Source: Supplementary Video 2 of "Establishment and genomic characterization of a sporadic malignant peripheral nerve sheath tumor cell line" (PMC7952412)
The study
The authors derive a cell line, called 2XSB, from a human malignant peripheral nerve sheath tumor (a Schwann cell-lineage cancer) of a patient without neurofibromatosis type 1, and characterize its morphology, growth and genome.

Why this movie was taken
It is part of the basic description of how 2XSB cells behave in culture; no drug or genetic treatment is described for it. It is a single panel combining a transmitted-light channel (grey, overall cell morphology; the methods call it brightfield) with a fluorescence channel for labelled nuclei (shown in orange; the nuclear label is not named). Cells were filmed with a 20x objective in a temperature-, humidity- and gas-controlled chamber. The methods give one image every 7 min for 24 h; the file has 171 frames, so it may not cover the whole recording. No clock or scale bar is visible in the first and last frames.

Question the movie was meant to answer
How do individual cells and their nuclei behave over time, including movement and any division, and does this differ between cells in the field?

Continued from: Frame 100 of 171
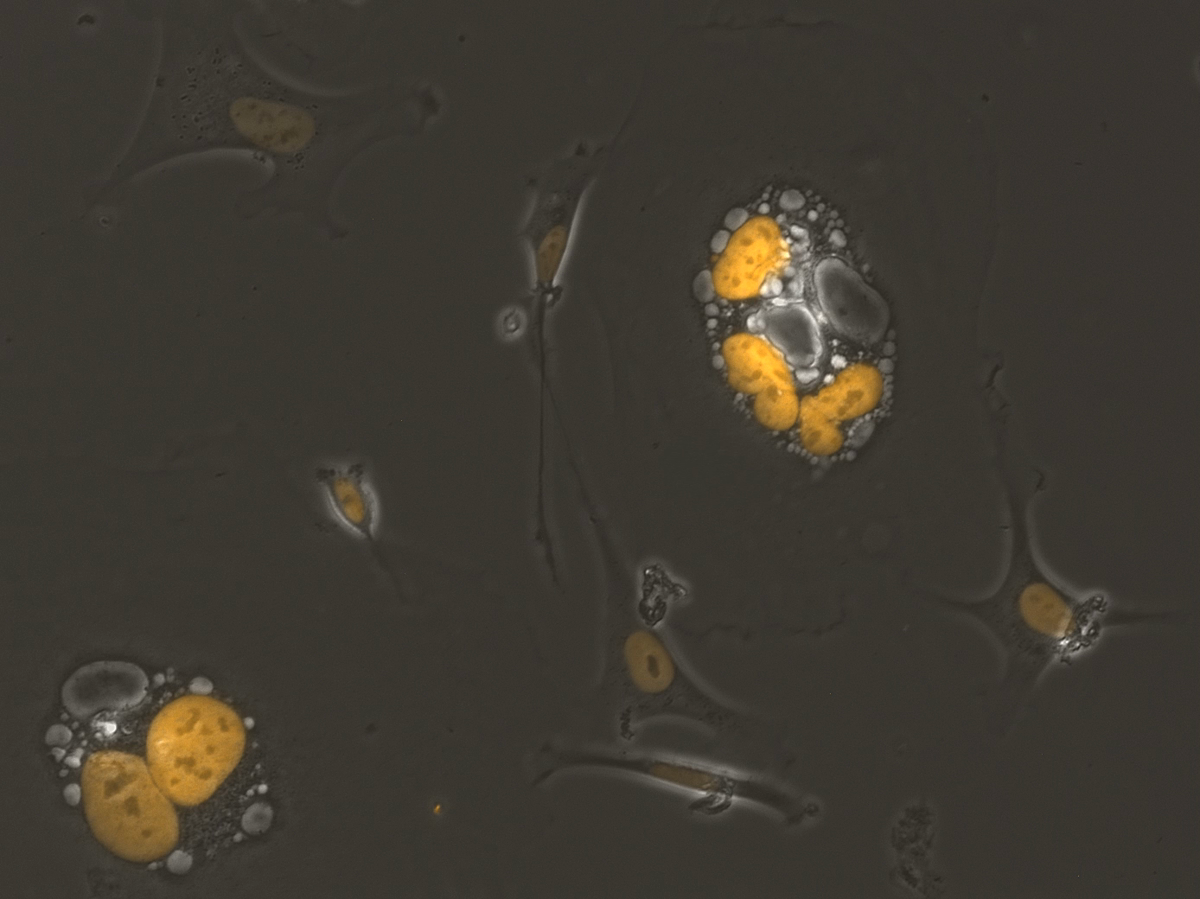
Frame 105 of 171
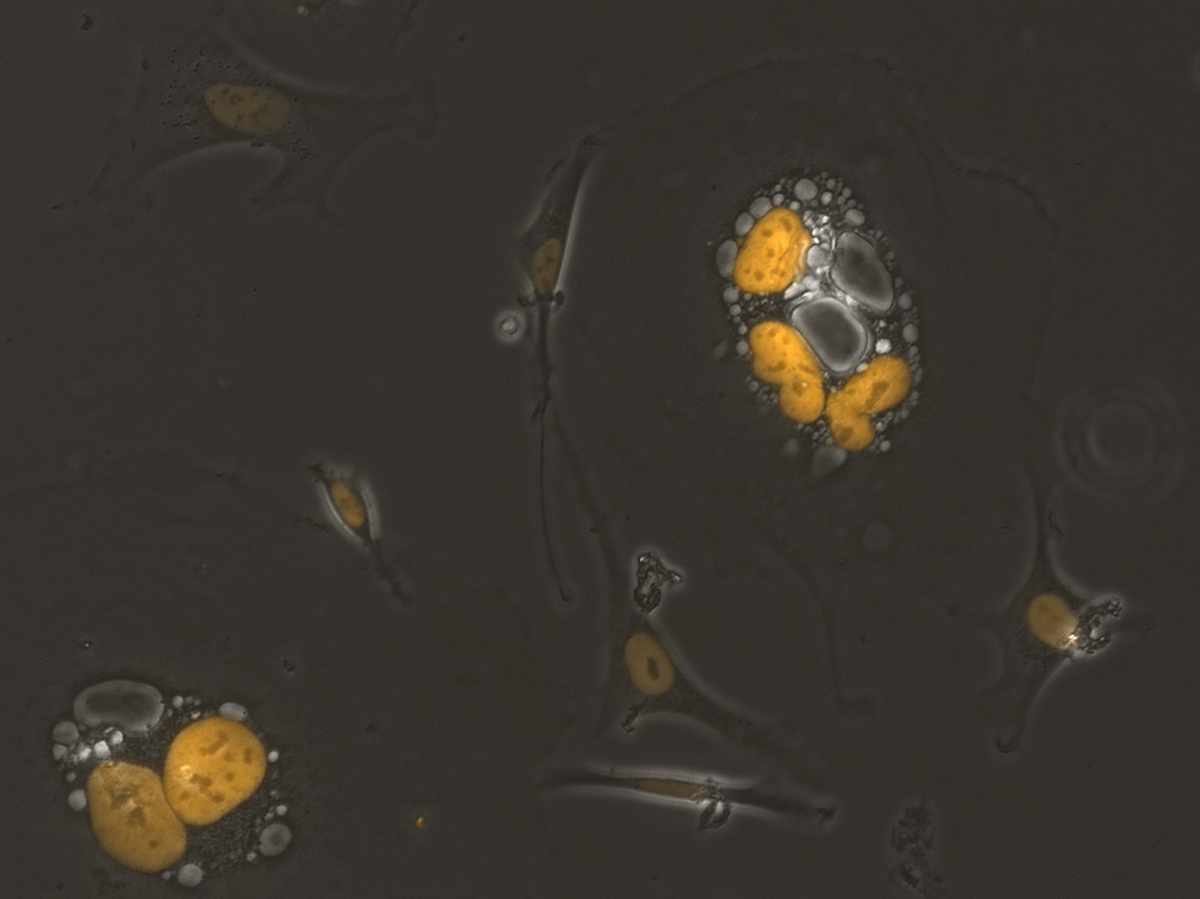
The right giant's vacuoles buckle and recover within about 35 minutes, so crumpling here is reversible rather than a sign of breakdown. The far vacuole breaks into irregular lobes first, the central one puckers a frame or two later, and both are smooth again by the end. Temporary fluid loss, changing membrane tension, or fission followed by re-fusion could explain this; the staggered order argues against one simultaneous cell-wide squeeze. A pale compartment also enlarges below the nuclei, but no clear ruffle precedes it, so macropinocytosis remains unproven.

A ruffle climbs this giant's far margin as the lamella spreads outward there, and the nuclei follow modestly, continuing its reversal.

The upper daughter's nuclear advance stalls, while its tail thickens near the body but stays anchored at the tip. The lower daughter's clump now protrudes from the cell edge, favoring surface attachment over uptake. The lower right cell withdraws its sideways processes and extends one downward, probably redirecting its adhesions. The left giant keeps drifting, and nothing divides.

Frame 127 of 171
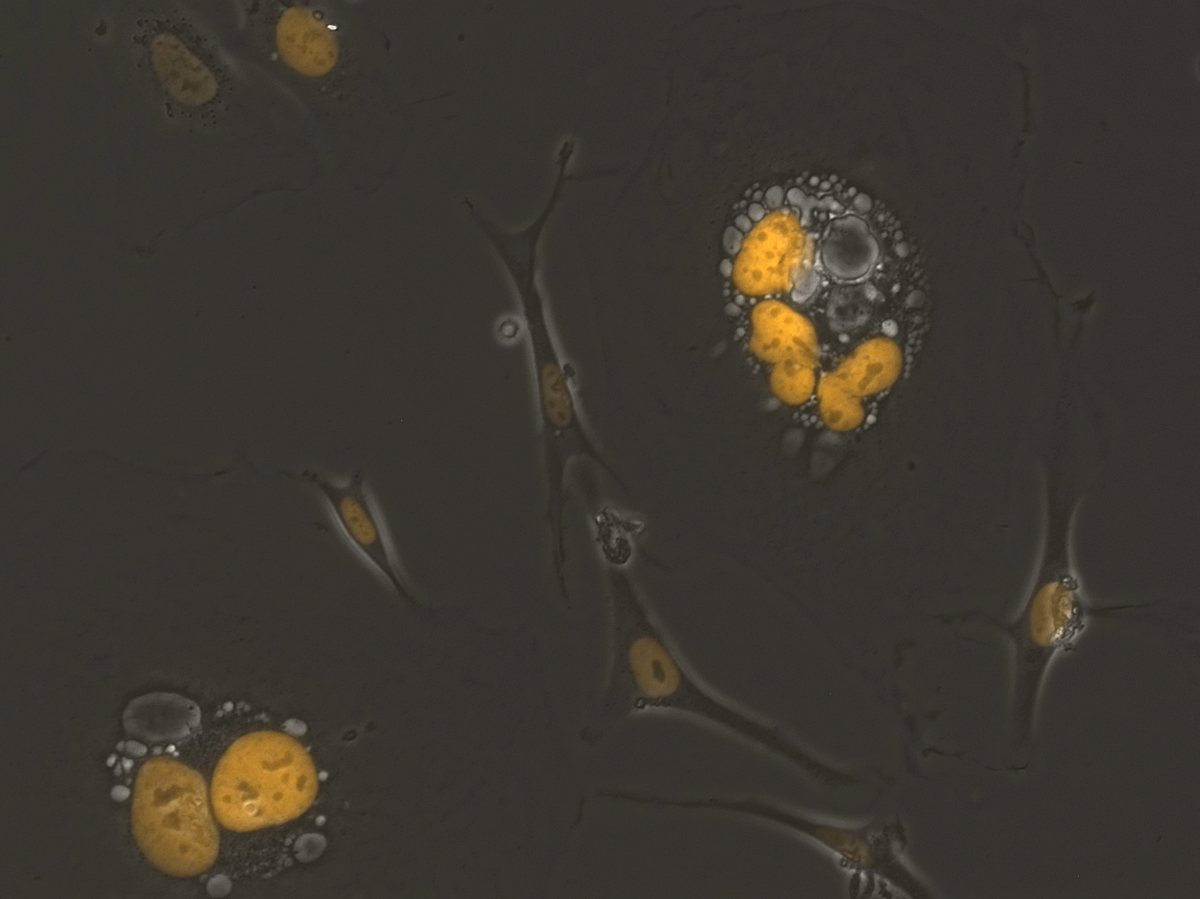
The upper daughter reverses polarity: its former tail becomes the broader end, and the nucleus follows. The tail's lower end thickens and spreads while the nucleus barely moves for over an hour; the nucleus then travels quickly down the cell as the old front splits into two tapered processes. New adhesions below probably gave its motor and contractile machinery a fresh anchor. The round body stays put, so it is no longer carried with the cell.

The lower daughter repolarizes too, drawing out a long tail and migrating to the granular clump ahead, then slowing there. The lower right cell stretches a long process upward, and its carried clump is drawn against the nucleus late.

In the right giant, the central vacuole shrinks mainly in the first half hour and ends puckered, this time without recovering, while the nuclear arc persists. The left giant's nuclei drift toward the small cells.

Another cell enters from above with a large nucleus labelled as strongly as the giants'. The upper left cell withdraws its processes and moves away, possibly responding to contact. Nothing divides.

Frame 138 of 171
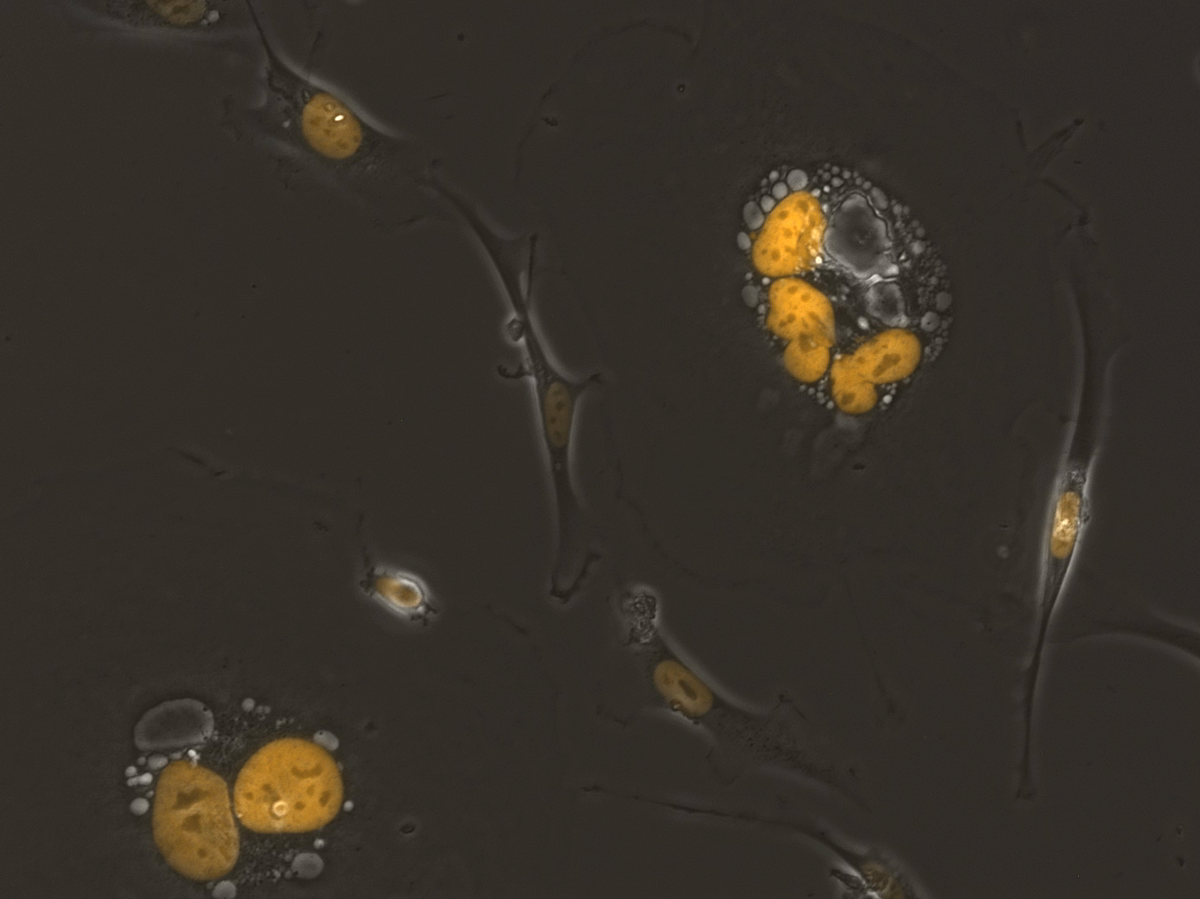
The slender cell loses its grip and recoils, as the upper daughter did earlier, but recovers more slowly. Within one frame its body snaps to its former lower tip as a small, bright sphere with one compact nucleus and short blebs or ruffles. It stays rounded for about an hour, then lengthens slightly. No chromatin separates, which favors retraction over division, although arrested mitosis or stress is possible.

The middle cell, long almost stationary, begins to migrate: its long lower process broadens into a ruffled lamella, the nucleus moves that way, and its clump is dragged behind. Below it, the lower daughter keeps its long tail anchored while its body slides toward the edge of the field. The lower right cell withdraws its side processes, and its narrowed nucleus travels upward.

The upper daughter replaces its fork with one process reaching nearly to the incoming large-nucleus cell; contact is unproven.

In the right giant, the large vacuole crumples, refills, then dents again. The central one also briefly refills, so its puckering was not lasting. Both giants stay in interphase.

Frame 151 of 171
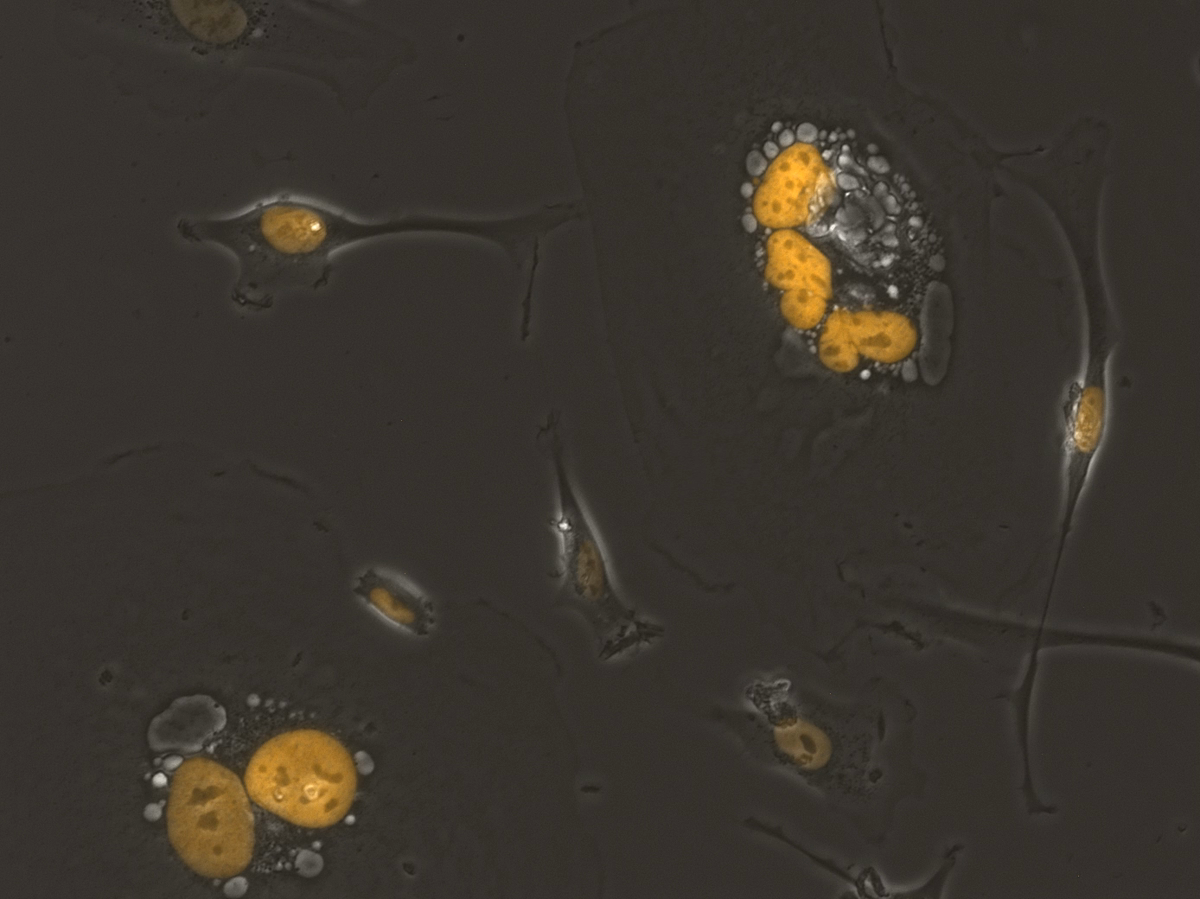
The upper daughter was probably adhering to the large-nucleus cell, which resolves the contact I called unproven. Their processes look continuous for about an hour; then, within about 14 minutes, the link is lost and the daughter recoils downward into a compact cell, before tapering out again on a ruffled lower foot. A strand left hanging beside the large cell's process is probably residual attachment, from either cell. The large cell swings sideways, now reaching the right giant's margin.

In the right giant, the large vacuole twice buckles and refills, then ends as many small compartments, so fission is likely. The lower central vacuole gives way to an elongated one along the far edge, perhaps by relocation and fusion with vesicles there.

The middle cell keeps migrating on its broad lamella, and its trailing clump catches up with the nucleus. The lower daughter's nucleus leaves the field below; the tail it left in view stays anchored, then lets go and shortens. The lower right cell advances upward with a broad front and anchored tail, which a broad process from a cell beyond the field now crosses. The slender cell stays short, its nucleus now elongated, making arrested mitosis less likely.

A round labelled cell appears for only three frames, probably floating past. No attached cell divides.

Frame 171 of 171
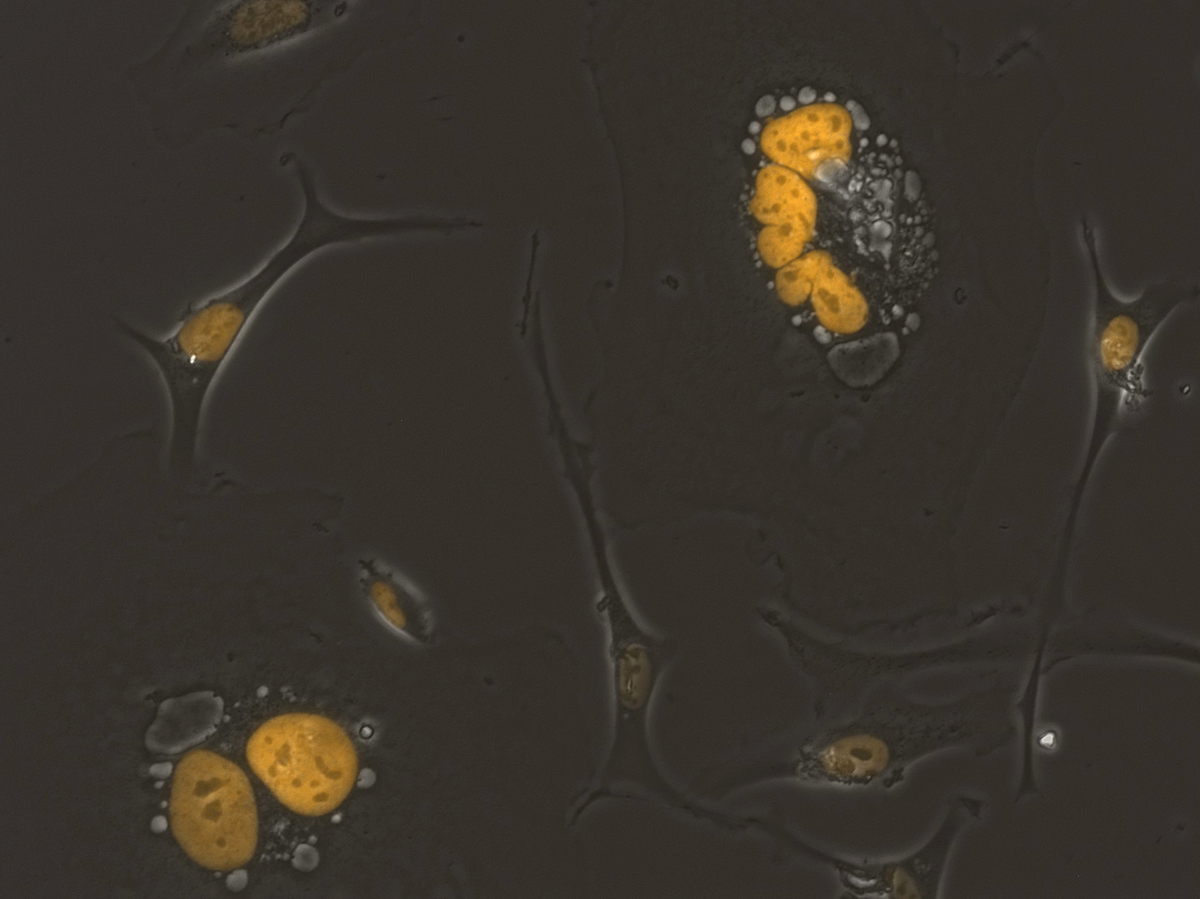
The two sister cells meet again. The upper daughter first spans the field: within about 50 minutes its tapered end is continuous with the hanging strand, while its body and nucleus travel down. The strand stays with the daughter after the large cell's process withdraws, so it was probably her own retraction fiber, reused as a track. Below, the lower daughter, still marked by its clump, regrows its long process, which meets the upper daughter's forked foot; its nucleus re-enters view late. A true junction is unproven.

In the right giant, a large central vacuole forms briefly. Within one frame it is gone, and a long tube runs from the center to a swollen sac beneath the lower nuclei; a frame later the tube has vanished, leaving a round vacuole beside the far-edge one and only vesicles in the center. Central fluid has probably been drawn to the edge through this tube. The far-edge vacuole then slides around beneath the lower nuclei as they rotate, suggesting a shared cytoskeleton.

The large-nucleus cell leaves this giant, forking behind as its nucleus advances. The middle cell spreads a lamella against the process crossing above it. The lower right cell's nucleus keeps rising past its clump while its broad front narrows late. The slender cell stays short.

Over roughly 20 hours, only one small cell visibly divided; both giants kept interphase nuclei, so their origin remains unresolved.

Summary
This tumor culture combines two flat, multinucleate giant cells with small, mostly mononuclear cells that crawl by extending ruffled edges, anchoring and contracting. From the start, the giants hold huge or lobed nuclei among vesicles, within thin lamellae. Their vacuoles repeatedly merge, buckle, shrink and refill, while ruffles travel around the margins and the nuclei move with the cell interior. The left giant drifts away from the small cells, then partly back. The right giant climbs slowly throughout, its nuclei ending well over one perinuclear width from where they began, although its sideways drift reverses between about 11 and 12 h.

A slender small cell that overlaps the left giant from the start slides to its edge at about 3.5 h and leaves by about 11 h. The one clear division occurs in a triangular small cell, whose chromatin begins condensing at about 4.9 h; it rounds up and splits between about 5 and 6 h. The daughters' bridge breaks at about 6.2 h, and both respread. The upper daughter recoils at about 8.4 h, respreads by 9 h, reverses polarity, adheres to a large-nucleus newcomer and recoils again at about 17.3 h. The slender cell recoils at about 14.8 h and stays short. The middle cell, nearly stationary for 15 h, then migrates. By 19.8 h the lower daughter's process has met her sister's foot, and both giants remain in interphase.

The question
The movie answers the question partly. Small cells change shape, polarity and direction within minutes to hours, with nuclei that elongate and travel along the body; giants move as whole assemblies, slowly and with changes of direction (frames 73–105). Division also differs: one small cell divides (frames 43–57), whereas neither giant shows chromosome condensation or cytokinesis through frame 171. Small cells differ among themselves, from long spindles to the compact slender cell.

With one division and two giants, the movie cannot give division rates or show that giants never divide. Their origin is not seen. The lower daughter's nucleus is out of view between about frames 140 and 164, so her return is inferred from her process and the clump she carries.

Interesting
The giants' vacuoles grow and shrink reversibly (frames 19–30, 100–138), and one central vacuole appears to empty through a long tube to the cell edge (frames 154–156). This could reflect endolysosomal fusion and fission with osmotic fluid exchange; in other cancer cells, swollen late endosomes and lysosomes also form and collapse reversibly when fission is blocked and restored (PMC10803372). Macropinocytosis is a possible source of fluid but is not shown. I am confident of the remodeling, not its cause. Fluorescent dextran, LAMP1 labelling and PIKfyve or macropinocytosis inhibitors would test this.

The right giant's nuclei are split by vacuoles, then regain an arc beside a granular center (frames 1, 73, 100, 171). A shared microtubule center could organize them. I am moderately sure of the coordination and unsure of the mechanism. Centrosome, Golgi and microtubule imaging, with brief nocodazole treatment, would test it; DNA quantification and longer lineage tracking could address ploidy and origin.

Small cells recoil after losing adhesion, then respread; one appears to reuse its retraction fiber as a track (frames 73–78, 127–171). Dividing cells are known to respread along the retraction fibers left by their mother (PMC7614879), so a similar memory outside division is plausible and could aid rapid reorientation. I am fairly sure of the recoil, less of the reuse. Labelled membrane and paxillin, plus myosin inhibition or fiber ablation, would test both.

